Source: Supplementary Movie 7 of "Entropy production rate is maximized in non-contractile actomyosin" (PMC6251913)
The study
The authors build a thin, cell-free network of stabilized actin filaments, crowded by methylcellulose onto a phospholipid bilayer on a coverslip. They add myosin, which assembles into thick filaments, and measure how different levels of motor activity affect filament motion, bending and energy dissipation.

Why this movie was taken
It belongs to the part of the study that compares motions of actin along and across the filament axis in the presence of myosin. Fluorescent actin filaments are red and labelled myosin is green. The caption gives no conditions; the matching figure uses about 2 µM actin and 40 nM smooth muscle myosin, but it is not certain that this movie does. One field is shown, by confocal microscopy. The clock runs from 00:00 to 22:30, read as min:s, so about 10 s per frame; what time zero marks is not stated. The length of the scale bar is not given.

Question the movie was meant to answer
How do the actin filaments move over time, in which directions relative to their own axis, and how does this relate to the myosin?

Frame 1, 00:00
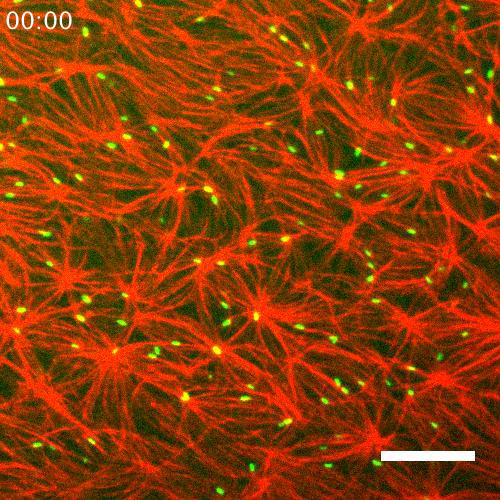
This is a cell-free imitation of a contractile actomyosin sheet. Methylcellulose crowds stabilized actin filaments onto a lipid bilayer, so they can slide and bend in a nearly two-dimensional layer but hardly grow or shrink. Myosin assembles into thick filaments with many heads, which use ATP to step toward actin's barbed ends. A thick filament gripping two actin filaments can slide them along their axes; where the filaments cross or are held elsewhere, the same pull can drag them sideways or bend them. The movie asks which motion dominates, and where the myosin is when it happens.

At time zero the network is already organized. Actin converges into star-shaped foci, joined by thick bundles and fans of curved filaments, with actin-poor gaps between them. These foci need not mean contraction: in companion movies of the same paper, similar open stars appear as an actin layer fills in and aligns, whereas a contracted layer ends as a few compact asters in a nearly empty field. This network probably sits in the ordered, uncontracted state, though what built its foci is not shown. The myosin forms short, separate, rod-like spots, many lying along actin. Some sit at foci, but several foci have no obvious myosin and many spots lie out on the arms, so motor accumulation does not simply match actin accumulation. One frame cannot show whether filaments are sliding, bending or stalled.

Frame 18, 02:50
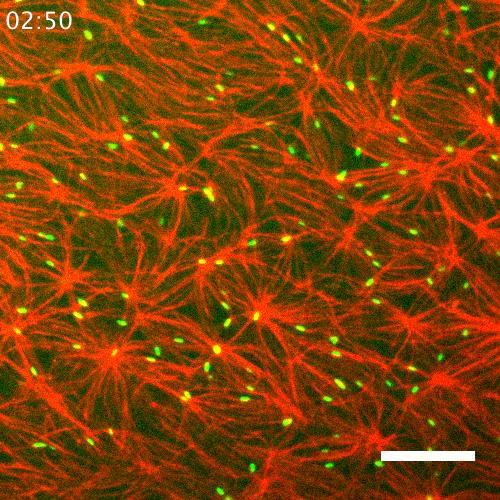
The actin network is nearly at a standstill, while some thick filaments already move along it. Over almost three minutes the foci keep their places and most arms their curvature, with only slight sideways shifts of some filaments and no visible convergence of neighbouring foci. Any motor forces that could contract the layer are therefore either small or balanced by tension, crossings and crowding.

Most myosin filaments stay within about half their own length of where they began, and some turn. The fastest few travel about one length, mostly along the local actin direction. One slips outward along an arm of the focus just west of the upper-right fan, away from that focus, while the actin pattern beside it shifts far less. Such a thick filament is moving relative to the bundle outline, as a stepping motor would, although sliding of a few unseen filaments beneath it could carry it too.

New myosins appear, for instance by 00:30 below a focus in the lower centre and by about 01:00 on a thick bundle at lower left, and both then persist. With no track leading to them, they probably landed from solution. Two closely paired spots have become single larger ones, suggesting that thick filaments meet or stack.

The stillness fits foci laid down while the layer assembled, but also an arrested network under balanced tension. In a related bilayer system, connected asters that had stopped moving still recoiled when cut [PMC9669029].

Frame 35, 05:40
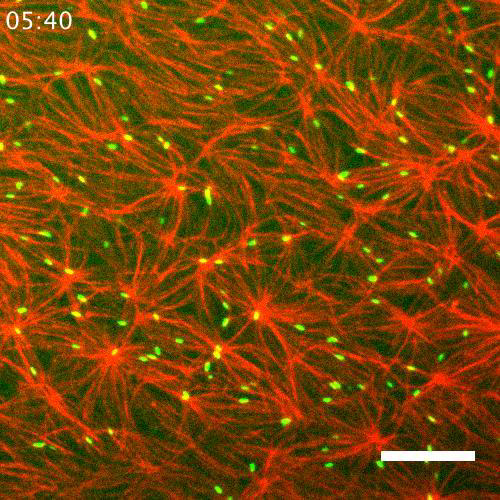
The larger actin foci still hold their places, but the fan at upper right is rearranging. Its dense convergence loosens from about 03:20 and gathers again as a slanting bundle by 05:40, the largest local change in the network. A thick filament beside it wavers until about 04:40, then aligns with a bundle leading away from the fan, nearly its own length from where it stood at 02:50 and displaced mainly across the local actin. Motor grip and sideways actin motion therefore occur together here, though which drives the other cannot be told. Elsewhere arms shift only slightly, so there is still no net contraction at this scale.

Other myosin mostly pivots or creeps by no more than about its own length. The bright myosin cluster beside the upper-central focus swings to a new angle. A lone large spot on a lower-central focus resolves into two by 03:50 and stays that way, which weakens my earlier reading that paired spots had stacked: filaments may simply overlap and separate. On a previously bare focus at left, a faint blur gives way to a sharp myosin spot at 03:30, which then persists, as expected for a thick filament settling from solution. That focus therefore existed before visible motor arrived, though undetected or earlier myosin could have helped build it.

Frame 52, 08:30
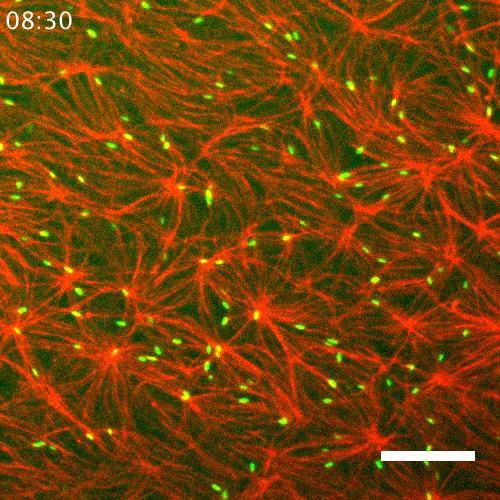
The network remains close to mechanical balance, and individual thick filaments are still its most mobile part. The major actin foci keep their positions and spacing. Between them, some thinner arms shift sideways by about a bundle width, and the fan at upper right loses the slanting bundle it had formed and splays out again, the clearest actin change of the interval. This is local transverse adjustment without net contraction. Axial sliding of actin within bundles remains unresolved.

Two thick filaments turn almost in place: one on an arm in the lower right-centre swings to lie across its former direction, and another near the upper-right fan tilts late on. Heads may be releasing one actin filament and engaging a differently oriented neighbour, although thermal pivoting around a remaining attachment would look similar.

Beside the paired myosin on the lower-central focus, a separate spot becomes visible at 07:10. The combined myosin signal there does not rise as it appears and its neighbour thins, so it probably split off from overlapping filaments rather than landing. At left, a faint spot that had been wandering across an actin-poor gap disappears after about 07:00; it was probably a loosely held thick filament returning to solution, or one drifting out of focus.

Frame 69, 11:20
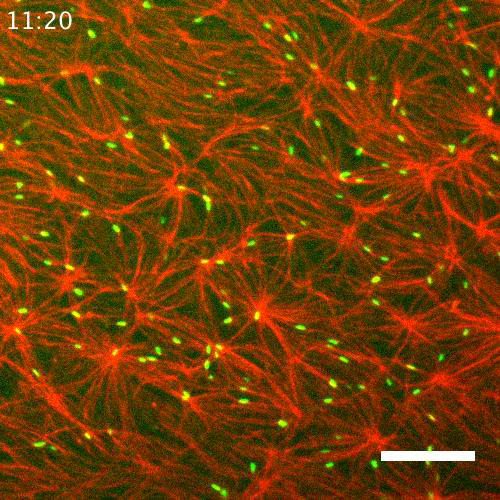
Actin filaments are now being drawn together sideways at two myosin-bearing sites, while the foci keep their spacing. Beside the upper-central focus, the bright myosin cluster bends between about 10:00 and 10:30, as its end nearer the focus turns to point along a faint arched strand leading there. That strand becomes distinct at the same time, which suggests that heads engaging its filaments are gathering them. Below the myosin spot on the bridge near the centre, a loose fan tightens modestly, by roughly 15% in width, into a slender strand first seen at about 10:00 and clear again at 11:20.

Both actin changes run mainly across the filament axis. Thick filaments may be pulling or linking neighbouring filaments together, but methylcellulose crowding could zip them up unaided once they touch, and most myosin spots show no such remodelling nearby.

One thick filament in the lower right-centre swings between orientations before settling obliquely along nearby actin by 10:00, as expected for a loosely held filament gaining more head attachments. At left, a faint spot brightens by 09:00 and stays, probably a thick filament settling onto the layer.

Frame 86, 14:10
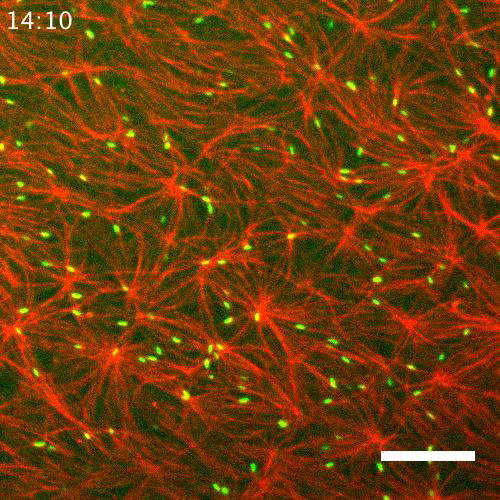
The actin network is still remodelling across the filament axis, but not always where myosin sits. The loosely splayed focus at right-centre has drawn into a narrower oblique bundle by 11:50 and keeps roughly that shape, with a distinct strand trailing from it by 14:10, although no bright thick filament lies on it. It was about as narrow early in the movie, so it seems to drift between the two forms. This favours crowding-driven zipping there, though a motor acting from elsewhere through connected filaments, or one too dim to see, could contribute.

Beside the upper-central focus, the arched link to the myosin cluster straightens while the cluster stays bent. The link may have come under tension, but relaxation of a previously bent strand would look similar. Larger foci keep their spacing, so local rearrangements still produce no net contraction.

On the arm west of the upper-right focus, a compact myosin cluster resolves into two parallel thick filaments, distinct by about 12:40 and farther apart by 14:10. They probably ride on neighbouring strands that are parting sideways, or one has shifted its grip. Other myosins mainly pivot in place, and axial actin sliding remains unresolved.

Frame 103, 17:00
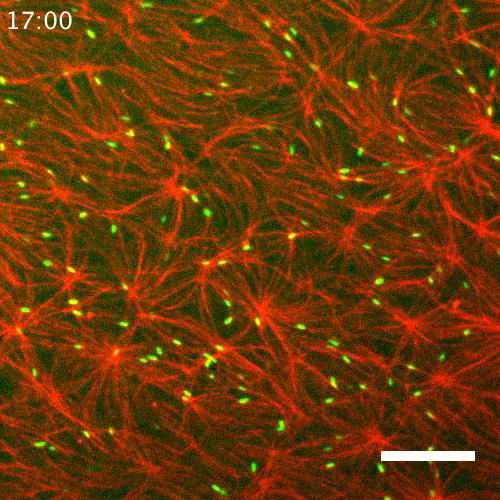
Thick filaments are regrouping on an actin scaffold whose major foci keep their spacing. Beside the upper-central focus, the bent myosin cluster separates into two thick filaments by about 15:40. The one nearer the focus then lies roughly one myosin length closer to it along the connecting strand, while its partner stays near the original site. Stepping toward barbed ends gathered at the focus could produce this, but filament polarity is unknown and actin could be carrying the myosin. The bend seen earlier was probably two thick filaments meeting at an angle rather than one cluster flexing.

The reverse happens at two other sites. Near the lower-central focus, separate myosins come together by about 16:30 and remain in contact as a crossed group. Between two left-hand foci, one thick filament shifts about its own length, mainly across the local actin, until it meets its neighbour by about 16:40. Heads gripping shared or converging actin could draw them together, without proving fusion.

The right-centre focus partly loosens its narrow oblique form at about 16:20, so its earlier tightening was not locked in. Weak crowding-driven bundling yielding to fluctuations or distant tension would fit. Axial actin sliding remains unresolved.

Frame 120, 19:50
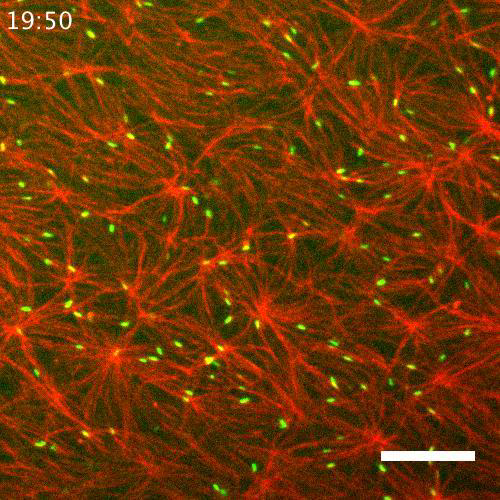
Thick filaments are still exchanging partners and orientation on an actin scaffold that barely moves. In the myosin pair between two left-hand foci, one member turns progressively from about 17:30 to 19:20 until it lies more nearly along the actin arm joining those foci, while its partner stays put. At the upper-left focus another turns at about 18:50 to 19:20 and keeps its new angle. These turns, held to the end, suggest heads progressively engaging actin in a new direction, although thermal pivoting followed by capture could produce them without a power stroke.

The crossed myosins near the lower-central focus draw into a more compact cluster by 18:30, probably as they turn into closer alignment. Near the upper-central focus, the separated thick filaments hold their new spacing, so the earlier displacement toward the focus was not the start of a continuous run.

The right-centre focus narrows once more at about 17:20, then opens and stays open from about 18:20, again without obvious myosin on it. In the lower field, a strand below the focus at right-centre, which was two thinner strands at 14:10, stays zipped as one bundle; a thick filament lies just beyond its lower end, so motor involvement there cannot be excluded. The foci neither converge nor disperse, and axial actin sliding remains unresolved.

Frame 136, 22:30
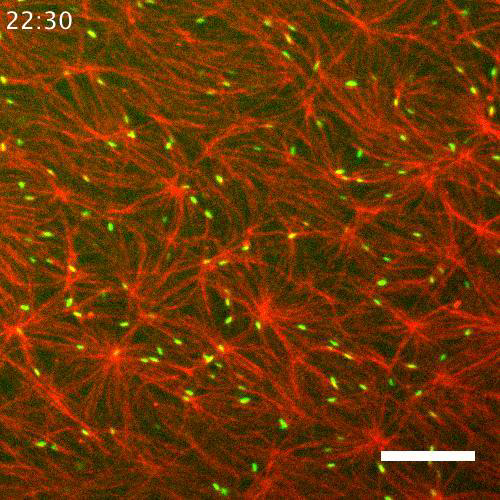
Actin is holding its large-scale arrangement to the end of the movie while myosin motion has largely died down. The fastest tenth of thick filaments now cover about a seventh of their length per minute, against more than a third at the start, although the actin pattern fluctuates about as much as before. Filaments gaining attachments, or a fall in available ATP, could slow the motors; steady actin fluctuation without fast motors suggests that much of it is thermal.

East of the upper-central focus, a faint, blurred myosin spot sharpens and nearly doubles in brightness by 21:10, then stays nearly in place. This is probably a thick filament settling from just above the layer and gaining head attachments, which supports capture from solution. The actin beside it shows no immediate collapse.

On the arm northwest of the left-hand focus that gained myosin early on, one spot parts at about 20:20 into two dimmer ones, strung out along the arm. Near the lower-central focus, the compact myosin cluster opens into a V with a separate spot beside it, so the compaction I noted was not lasting fusion.

Some arms around the upper-central focus loosen sideways, yet the major foci keep their spacing. Across the movie, visible actin motion is mostly small and transverse, whereas the thick filaments that travel farthest go mainly along actin. Sliding of actin itself within bundles remains untested by these images.

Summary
Crowding holds stabilized actin in a thin layer where myosin thick filaments could slide filaments along their axes, or pull them sideways where they cross. Star-shaped foci and thick bundles already exist at 00:00 and largely keep their spacing to 22:30, so the network stays near mechanical balance without net contraction. In a companion movie, a layer that starts with similar foci later collapses into a few compact asters; nothing like that happens here. Tension, crossings and crowding may balance the motors, or motor activity may be low.

Within this scaffold, some actin regroups sideways. The upper-right fan loosens, gathers and splays again between 03:20 and 08:30. Around 10:00 a fan beneath a myosin on the central bridge tightens modestly. The right-centre focus narrows by 11:50, partly loosens at 16:20 and stays open from about 18:20, without obvious myosin on it.

Most thick filaments pivot or creep within their own length, but about a fifth end more than one length away, and the farthest go nearly three. Their motion slows to less than half its early rate. Some appear without a visible track, probably from solution: on a left-hand focus at 03:30 and east of the upper-central focus by 21:10. Others separate or regroup, as beside the upper-central focus by 15:40 and near the lower-central focus from 16:30.

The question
Partly. The visible actin motion is small and mainly transverse: arms shift by about a bundle width, fans gather into strands, and some loosen again. Sliding of actin along its own axis is not tested, because a uniformly labelled bundle can slide without changing its outline, so the movie cannot show that transverse actin motion dominates.

Myosin shows the axial side. Of 21 long-distance movers lying on clearly aligned actin, 15 travelled within 30 degrees of it, more than chance would give, and early on the neighbouring actin pattern shifted far less than they did. Thick filaments therefore do move along bundles, by stepping or by riding on filaments that slide unseen.

The link between myosin and actin remodelling is loose. The bridge fan tightens beside a thick filament, but the right-centre focus changes without obvious myosin, and most myosins have quiet actin around them. As myosin slows, the actin pattern keeps fluctuating about as much as before. Transverse forces from motors are therefore plausible but not separated from crowding and thermal fluctuation. No motor-free control is shown.

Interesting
First, actin foci do not require visible myosin to persist, and one at left gains it only at 03:30. Crowding during assembly may build them, or earlier motors may have done so. I am confident of the mismatch but unsure of its cause. Filming assembly with and without myosin, and mapping barbed ends, would test this.

Second, myosin moves along actin without contracting it, and not always inward: two thick filaments beside the focus west of the upper-right fan move outward along their strands, away from that focus. Mixed filament polarity would give this and would also cancel net pulling. I am confident of the motion, much less of the cause. Sparse speckle labelling of actin would show whether actin or myosin slides.

Third, thick filaments slow over the movie, several turn and then hold an angle, as in the left-hand pair from 17:30 to 19:20, and associations reverse, as when the compact lower-central cluster opens into a V by 22:30. Heads may progressively capture more actin, or ATP may run down. I am confident of the slowing but not of its cause. Replenishing ATP, or blocking the motor while preserving actin binding, would separate these.

